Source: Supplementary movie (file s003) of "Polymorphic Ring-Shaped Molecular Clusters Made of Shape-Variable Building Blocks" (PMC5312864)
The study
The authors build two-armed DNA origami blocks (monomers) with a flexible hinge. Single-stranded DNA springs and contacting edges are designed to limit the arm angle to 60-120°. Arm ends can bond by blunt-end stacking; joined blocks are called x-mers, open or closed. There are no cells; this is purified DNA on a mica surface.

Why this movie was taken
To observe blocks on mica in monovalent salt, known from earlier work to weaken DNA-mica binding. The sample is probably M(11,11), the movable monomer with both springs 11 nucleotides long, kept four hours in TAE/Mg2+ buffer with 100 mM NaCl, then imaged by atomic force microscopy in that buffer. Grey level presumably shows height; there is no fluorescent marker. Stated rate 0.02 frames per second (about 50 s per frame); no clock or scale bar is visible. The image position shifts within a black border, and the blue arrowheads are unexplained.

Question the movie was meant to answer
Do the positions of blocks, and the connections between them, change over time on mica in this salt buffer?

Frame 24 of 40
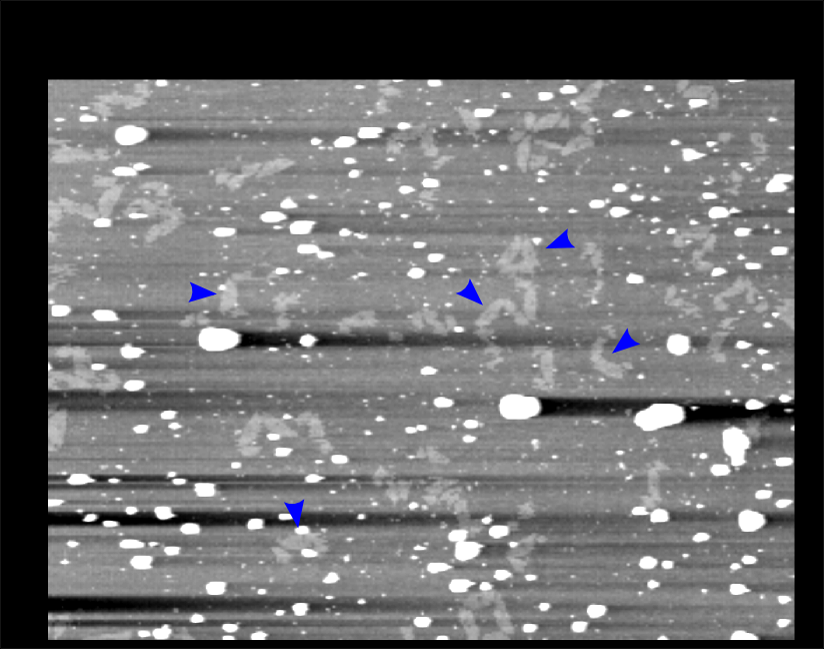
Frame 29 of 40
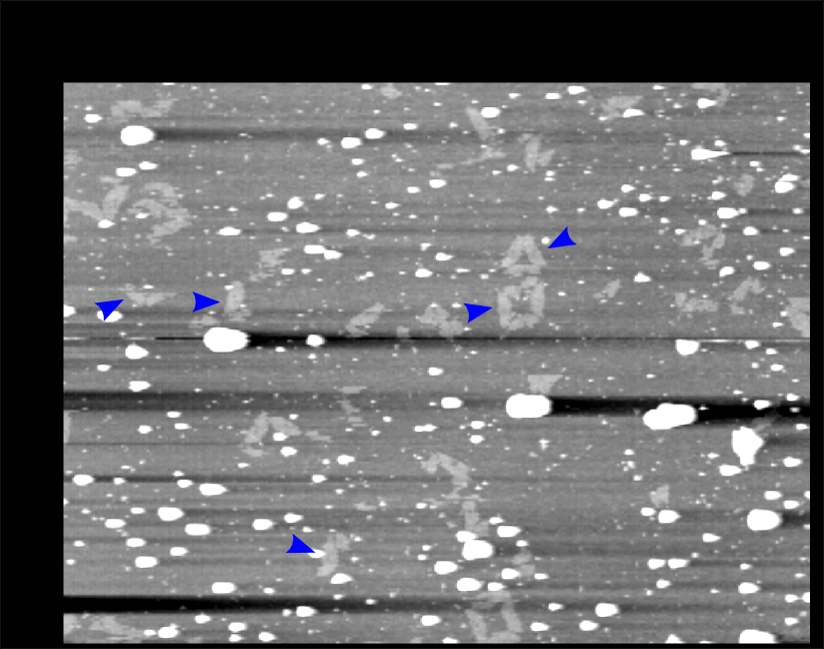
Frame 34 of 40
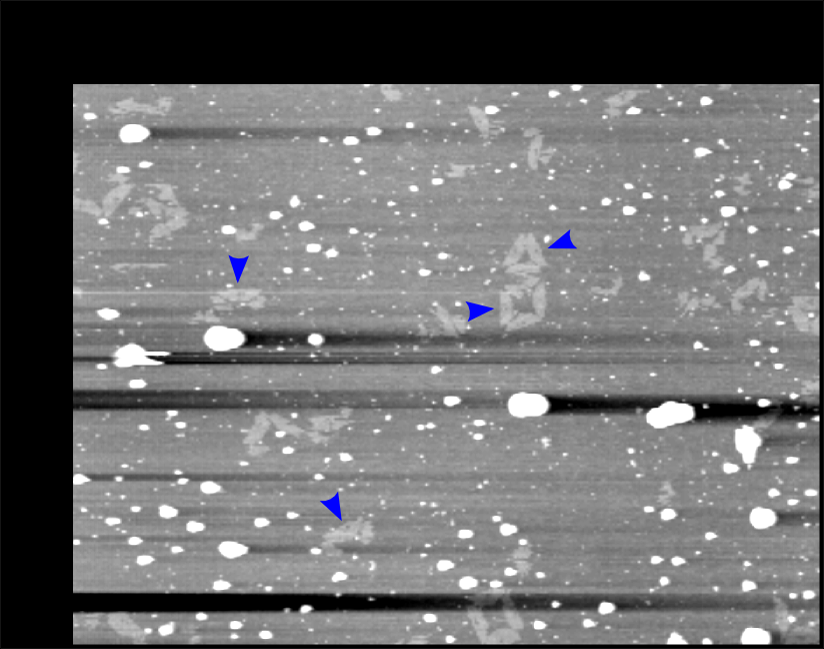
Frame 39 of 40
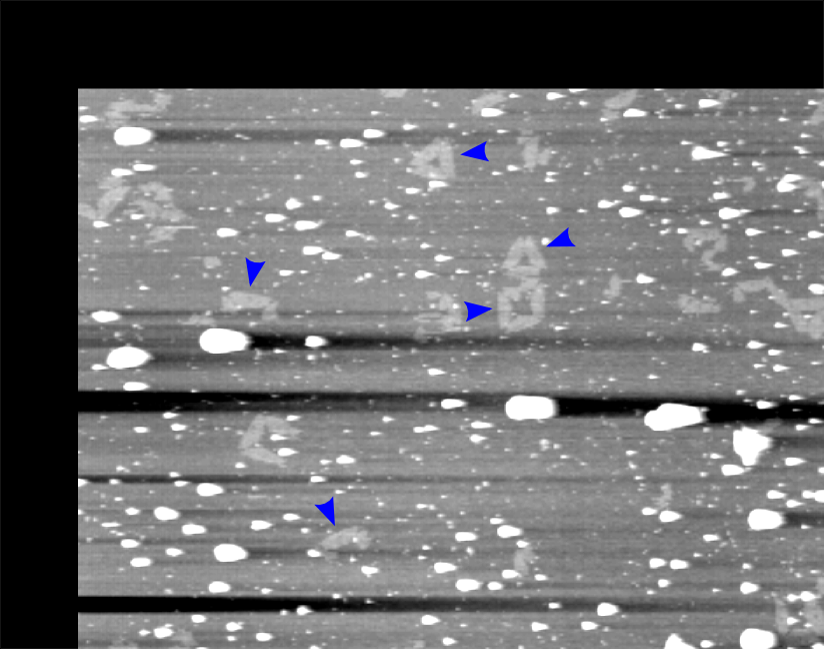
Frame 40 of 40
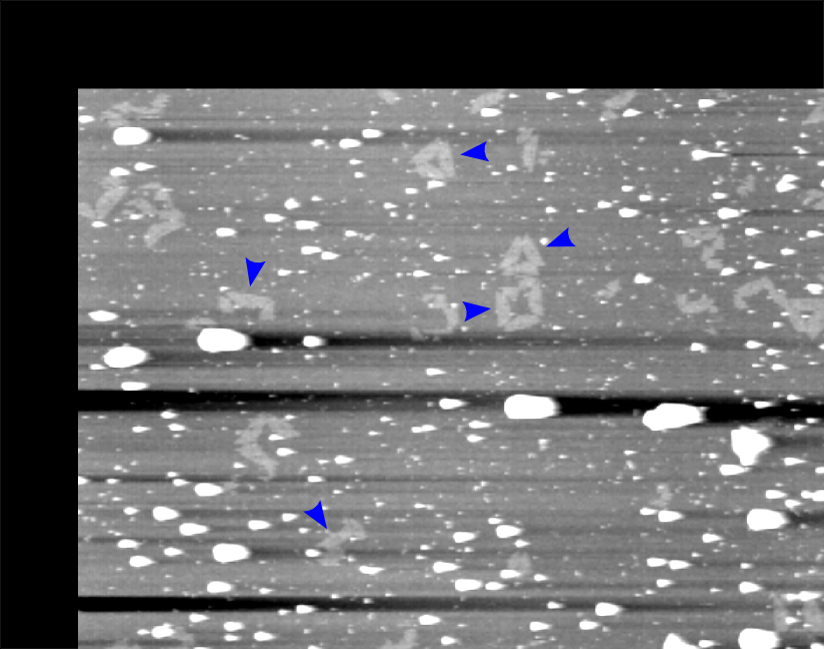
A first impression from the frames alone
An open angled block and its neighbour fold into a four-sided loop that then lasts to the end. Seen: the M-like open arrangement holds through frame 26, the free limb folds inward in frame 27, and a four-sided outline is present from frame 28 to frame 40 with only slight skewing. Inference: this is the best candidate in the movie for intramolecular closure of an x-mer on the surface. One partner stays put while a loose arm swings to it, so uneven adsorption could favour closure by holding partners together. Firm adsorption of two blocks that merely touch would look the same, because no stacked joint is resolved.

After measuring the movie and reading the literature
Two DNA block pairs meet as open ring
In one event in one movie, a pair of joined DNA blocks turned about 45 degrees, moved against a neighbouring pair and stayed as a four-sided outline with one misaligned side, an event the authors already show and call an open four-block cluster.

What cannot be tested comes first. This is one event in one movie; the second file is a copy in 40 of 40 frames. There is no control with capped ends and no change of scan force, so bonding between the pairs, the role of adhesion and the role of the tip stay open.

The event itself is real. An M-like chain below the lasting triangle is present in frames 14-26, is part-way in frame 27, and is a four-sided outline in all 13 frames from 28 to 40. Grey level at the new top-left side rises from 12 or less to 35-48 above background in one frame, while the interior falls to background.

The reading needs three corrections. First, the units. A ring's side is two arms of two monomers joined mid-side, and the corners are hinges. The sides here are about 150-180 nm, so this is two 2-mers, four monomers.

Second, the motion. The moving pair's full side goes from 44 degrees to 85 in frame 27 and 93 afterwards, then shifts about 12 pixels, while the neighbour's side stays near 88-90. A turned copy of the moving pair fits its final place; the control part fits unturned. Because the bend relative to the neighbour reverses, I infer that the pair changed which end arm is in contact, or flipped. The mirrored fit is just as good, so I cannot choose.

Third, closure. The top side is two halves offset by 8.5 pixels, about 30 nm, in 13 of 13 frames. The tilted bottom side gives 2.9 pixels, though above 4 in three frames. The outline is therefore not shown to be closed.

The source paper says this already. Fig 2e shows these frames as '2-mer and 2-mer to open 4-mer'. The supplement shows trans, dislocated and mismatched joints in still images and treats them as kinetic traps, and open, mismatched clusters after the salt treatment.

Against my reading: an arch occupied this site in frames 7-8, vanished in 9-11 and returned by 14, and DNA-level area halves over the movie. Replacement by another pair is therefore possible, at about 15%. The tip may have helped, as documented for other bonds on origami.

The nearest published work beyond the source is filmed trial docking of blunt-ended origami on lipid bilayers. What is left as new is the measured turn, shift and lasting misaligned joint of a single event. The finding is ordinary for this system and already in print, so I score it low.

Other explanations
1. Replacement: the mobile 2-mer leaves and another lands (about 15%). For: an arch was here in frames 7-8, gone in 9-11, returned over 12-14, and DNA-level area falls from 14.3% (frame 7) to 7.0% (frame 40) (crude threshold). Against: frame 27 is a part-way pose.
2. Properly closed 4-mer by hinge folding (about 5%). Against: seam in 13 of 13 frames and the authors' 'open' label.
3. Drift, scan artefact or repeated frames (under 2%). Against: static neighbour; highest consecutive-frame correlation 0.982.
Remaining few percent: other paths, such as a hinge flip within the M.
Separate questions that cut across these. Tip push as a contributor: perhaps 30%, untested; tips can break bonds on origami elsewhere (PMC7496922), but the outline survives 12 further scans. Adhesion without stacking between pairs: not separable from bonding here; the continuous bottom side only mildly favours a bond.

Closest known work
Nearest: PMC5312864 (source, opened): the same event in the same frames, plus static dislocated and trans bonds called kinetic traps. Left as new: only the measured turn, shift, seam and persistence for one event.
PMC4560778 (opened, passages): HS-AFM of blunt-ended origami on lipid bilayer, repeated association and dissociation, reorganization-coupled fusion, defect filling. Same kind of trial docking; differs in crosses, bilayer, lattices.
PMC7496922 (opened, passages): tip disrupts streptavidin-biotin on origami; bears on the tip question only.
PMC12058615, PMC9853508, PMC9268156 (not opened; search abstracts): origami lattice assembly on mica or bilayers by AFM.
PMC7693582 (not opened): flexible multi-joint DNA ring motif.

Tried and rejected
S002 as a second movie: a copy, 40 of 40 frames. Telling in-plane turn from flip by fit: fails, mirrored r 0.83 vs 0.81. Outer-edge detector for the top seam: caught the triangle base on the left half in 7 of 13 frames, so ridge position was used per frame. A seam test with a 4 px limit is not clean: the bottom side exceeds it in 3 of 13 frames, though always below the top side in the same frame. Other rings: one at the lower edge was already present and is gone in frame 36; a three-sided ring appears at frame 36 where only streaky fragments were, so neither gives a path.

